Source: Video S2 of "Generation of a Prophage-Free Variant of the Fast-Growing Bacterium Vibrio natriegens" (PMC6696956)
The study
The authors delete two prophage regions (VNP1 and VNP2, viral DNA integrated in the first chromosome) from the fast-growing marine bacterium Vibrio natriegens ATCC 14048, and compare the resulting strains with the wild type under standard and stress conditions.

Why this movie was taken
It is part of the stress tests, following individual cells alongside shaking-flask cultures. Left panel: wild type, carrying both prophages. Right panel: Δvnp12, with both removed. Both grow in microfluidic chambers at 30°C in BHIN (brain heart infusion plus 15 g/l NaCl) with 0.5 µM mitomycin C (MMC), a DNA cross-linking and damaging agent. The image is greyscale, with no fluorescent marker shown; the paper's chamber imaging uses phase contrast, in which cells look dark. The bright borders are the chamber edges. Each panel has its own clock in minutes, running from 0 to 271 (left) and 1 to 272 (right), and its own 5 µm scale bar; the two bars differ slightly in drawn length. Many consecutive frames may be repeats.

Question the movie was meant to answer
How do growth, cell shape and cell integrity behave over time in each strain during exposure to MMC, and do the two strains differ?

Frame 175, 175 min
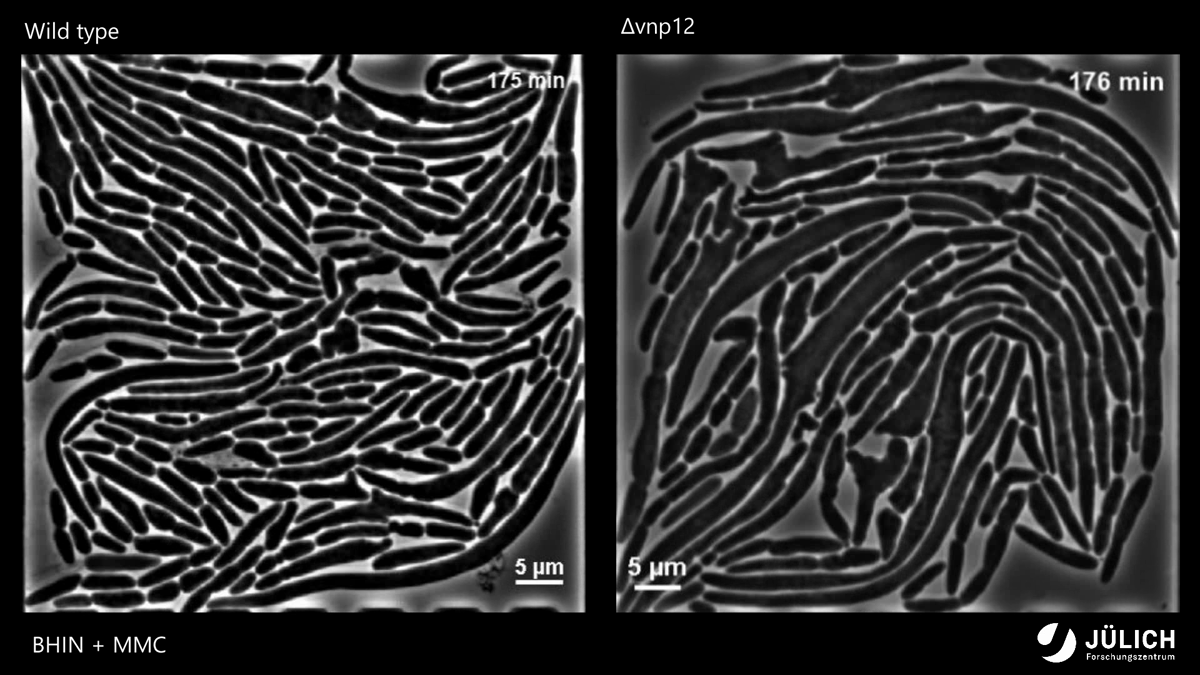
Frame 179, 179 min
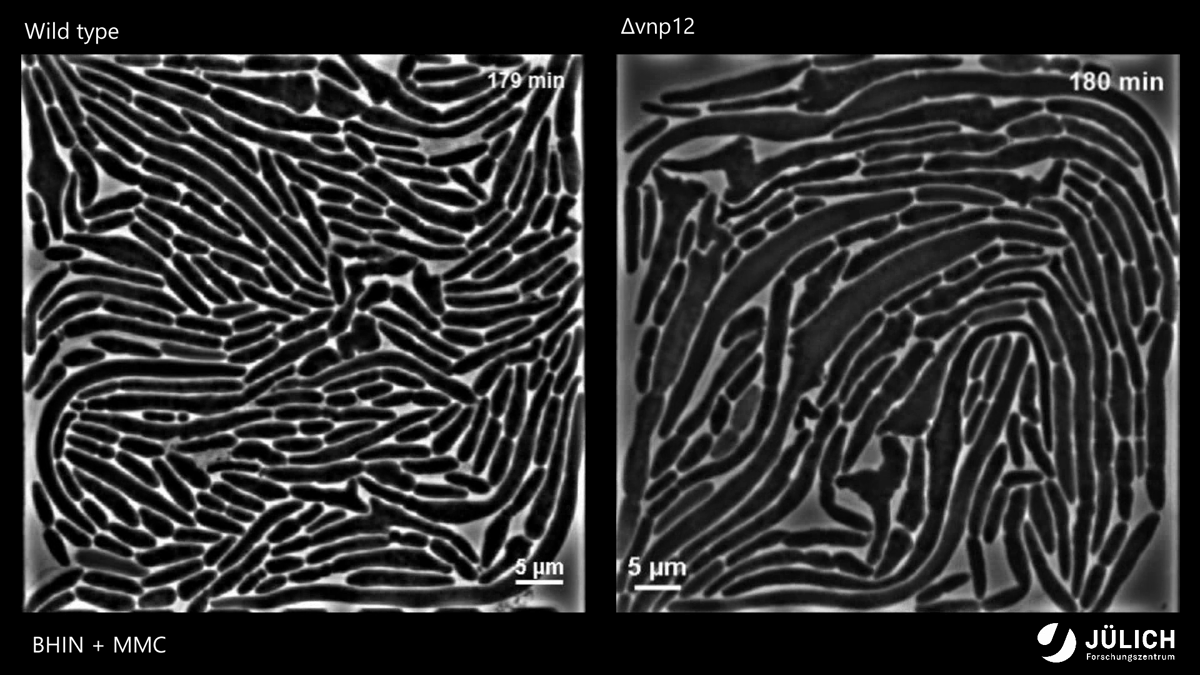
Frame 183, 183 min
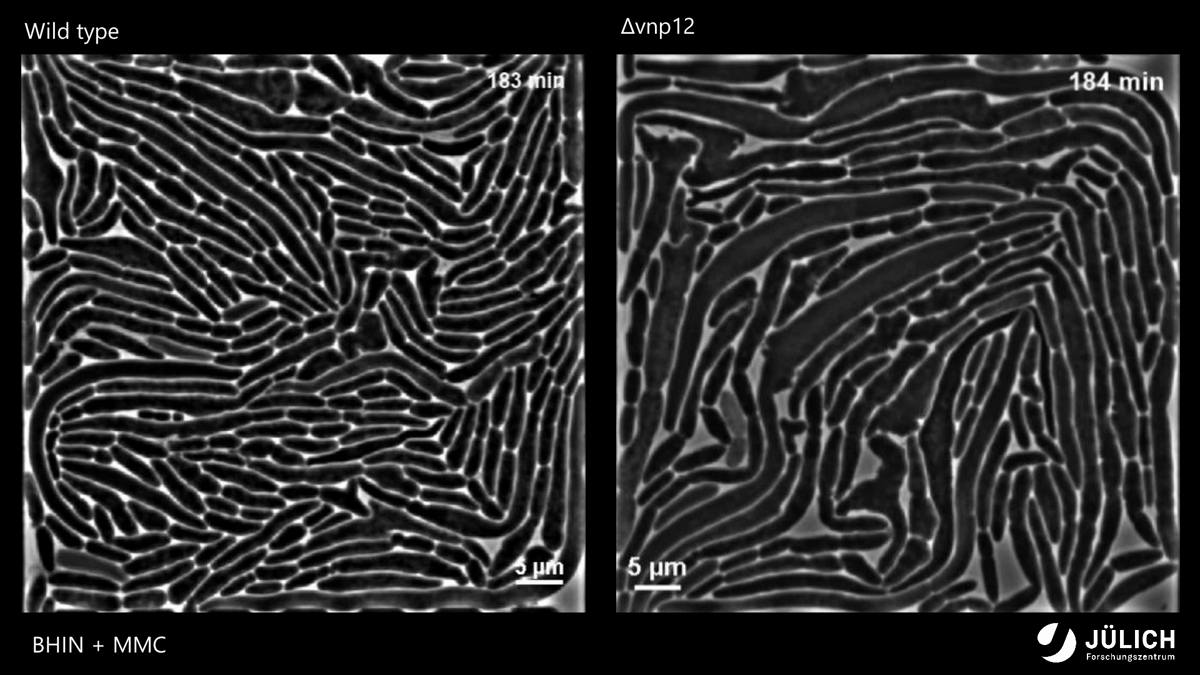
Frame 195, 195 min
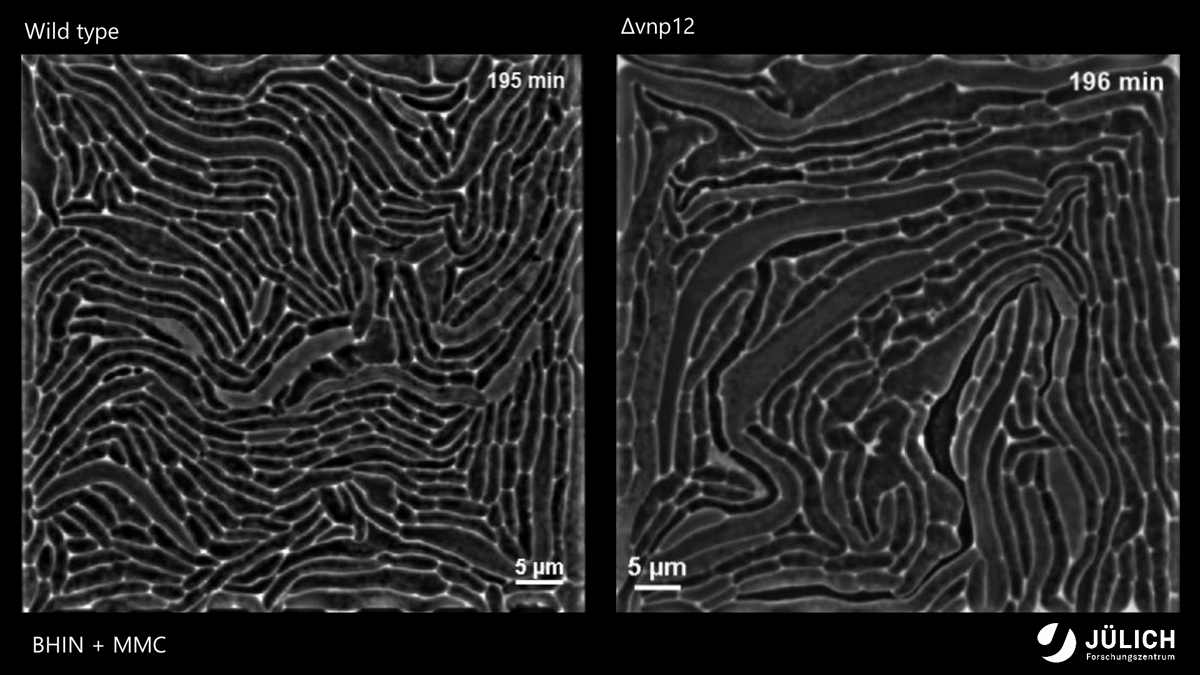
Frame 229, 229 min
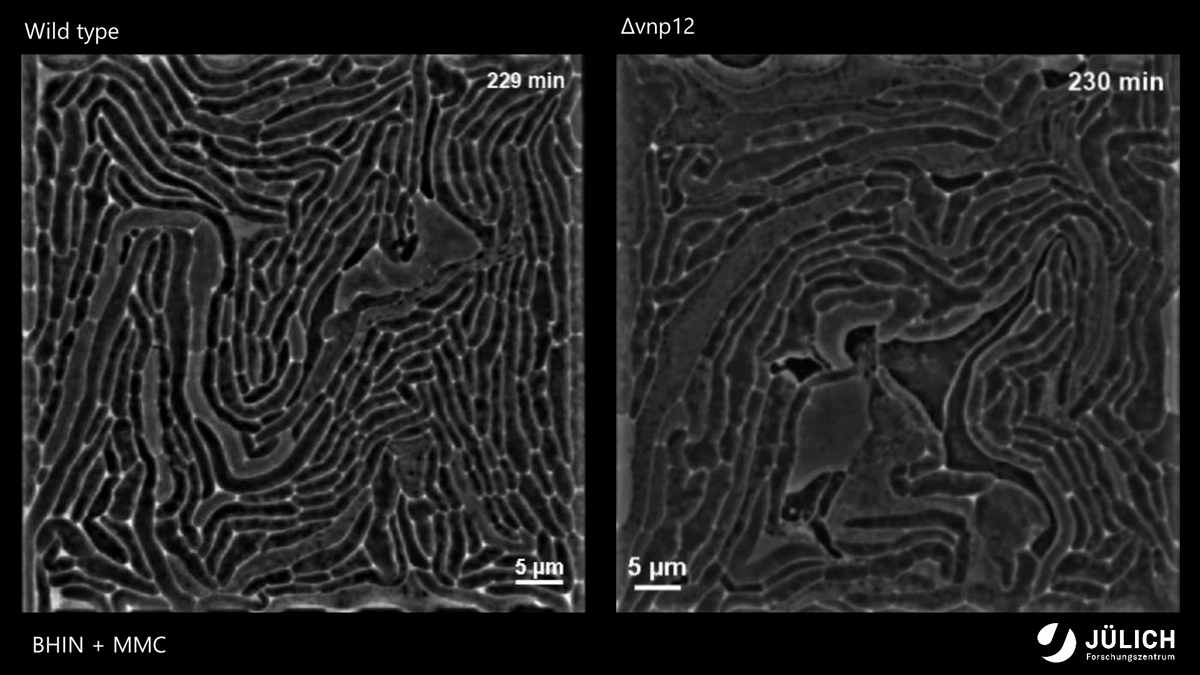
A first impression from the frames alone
Pale wild-type 'ghosts' stay plump or even widen under crowding. Frames show sharply outlined pale cells keeping straight or convex borders for at least a quarter of an hour while neighbours grow against them. The long one looks broader and paler at 201 than at 193. A cell with an open envelope and no turgor should be crushed into concave shapes, as some Δvnp12 bodies are. These pale cells may therefore be swollen, diluted and still pressurised (membrane closed), not leaked out. This questions the notes' reading of paling as death by leakage. The swelling mechanism is inference.

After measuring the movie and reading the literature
Pale cells stop growing, and most later bend
Wild-type Vibrio cells that turn pale under a DNA-damaging drug keep their outline for a while but do not go on growing, and two of the four we followed were later clearly bent by their neighbours, which fits emptied cell husks better than inflated living cells, although no test of the membrane was possible.

First, what cannot be settled: no dye or cytoplasmic marker was imaged, so whether a pale cell is sealed, leaking or under pressure is untested here.

The first reader saw pale wild-type cells staying plump under crowding and proposed that they are swollen, diluted and still pressurised. The pale cells are real, and the two named rods do keep their outline during frames 193-209. The lens-shaped area does not: it starts as a grey cell and becomes a concave patch between neighbours. The claim that the long cell broadens between 193 and 201 is not borne out. Its greatest width is 21.3 and then 21.5 pixels, and its area is 2455 and then 2330. It is brighter and more even, not larger.

I followed four wild-type bodies, three of them from dark to pale. The evidence on swelling at onset is mixed. The lower rod shows no jump. The long cell gains 22% over six minutes before and at paling, part of it from where its end was drawn. A fourth cell, added as a further test, gains about 25% and widens from 14.6 to 17.1 pixels as it pales. Dark regions would be expected to gain about 12% in that time. A modest swelling at the start is therefore possible, but it is small next to a two- to three-fold change in grey.

After paling the picture is clearer. None of the four keeps pace with growing neighbours; the largest later drift is about 20% where dark-region growth would give near 58%. Two of four become clearly concave or bent (long cell; lower rod), one slightly and one not. One prophage-free body is also bent by eye, so the supposed contrast between plump wild-type and crushed Δvnp12 bodies does not hold, and prophages are not needed for the look. The untreated control has no comparably sharp pale cells to 200 minutes.

The premise that an open envelope must be crushed is weak. Lambda-lysed E. coli remain rod-shaped, less refractile ghosts for a time. Leakage with an envelope that holds its outline for a while is my preferred reading, at about 65%; brief swelling before leakage is a live alternative.

One loose end is the long cell, which darkens again at nearly constant area. It is one of four, beside an opening gap, and probably optical.

The parts of the source paper I read report elongation and lysis, not these ghosts. What is new is small: such ghosts being bent in a crowded V. natriegens chamber.

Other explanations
A. Swollen, diluted, sealed and pressurised (the reader's idea), about 12%. For: 22-25% gain around onset in 2 of 3 cells, and 1 of 4 straight throughout. Against: no sustained enlargement after paling, no jump in 1 of 3, later bending in 2 of 4. Untested: membrane and turgor.
B. Brief swelling followed by rupture or leakage, which would combine A at onset with the main reading afterwards, about 10%. For: the added rod. Against: part of the long body's gain comes from seeding, and 2-min sampling blurs the order.
C. Sealed but non-growing cell that lost density without swelling, about 8%. For: near-constant area with changing shape. Nothing here tests it against leakage.
D. Optical effect (focus, shade-off, scaling), about 5% for paling, but the leading account of the long body's re-darkening. For: contrast falls as the chamber fills and black cells lie beside gaps. Against: single cells pale among unchanged neighbours.
Phage lysis is not required for the appearance: one Δvnp12 body looks the same (1 body, by eye). Its cause is untested.

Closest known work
Nearest: PMC10865782 (opened at passages). Lambda lysis in E. coli leaves less refractile ghosts that at least temporarily retain rod shape. Same: fast loss of refractility with the rod outline kept. Differs: E. coli with induced lambda, no MMC, no packed growing neighbours. What is left as new: only the later bending of such bodies in a crowded V. natriegens chamber, a small and expected addition.
PMC5029484 (opened at passages): protein E lysis expels cytoplasm and leaves structurally intact envelopes, so an open envelope need not collapse. Differs: engineered lysis in a fermenter.
PMC4834629 (opened at passages): explosive lysis of P. aeruginosa, including under MMC, through round dye-excluding cells. Same: DNA-damage trigger. Differs: rounding and annihilation rather than persistent rods.
PMC8777944 (abstract only): protein E ghosts keep shape, holin-endolysin products look like collapsed sacs.

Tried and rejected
Lens: watershed and threshold outlines leaked, so hand outlines were used. Dark neighbour of the upper rod: outlines missed the cell, replaced by regional linking. Lower rod at 221 and 229-233, and upper rod at 221: failed outlines dropped. Δvnp12 body: both threshold and watershed outlines fragmented or leaked, so no area is claimed and only its bending by eye is kept. Long body at 235-239: partial outlines, area not used. My first statement that no cell gained area on paling was too strong and is withdrawn after a check. Two literature searches found nothing closer.

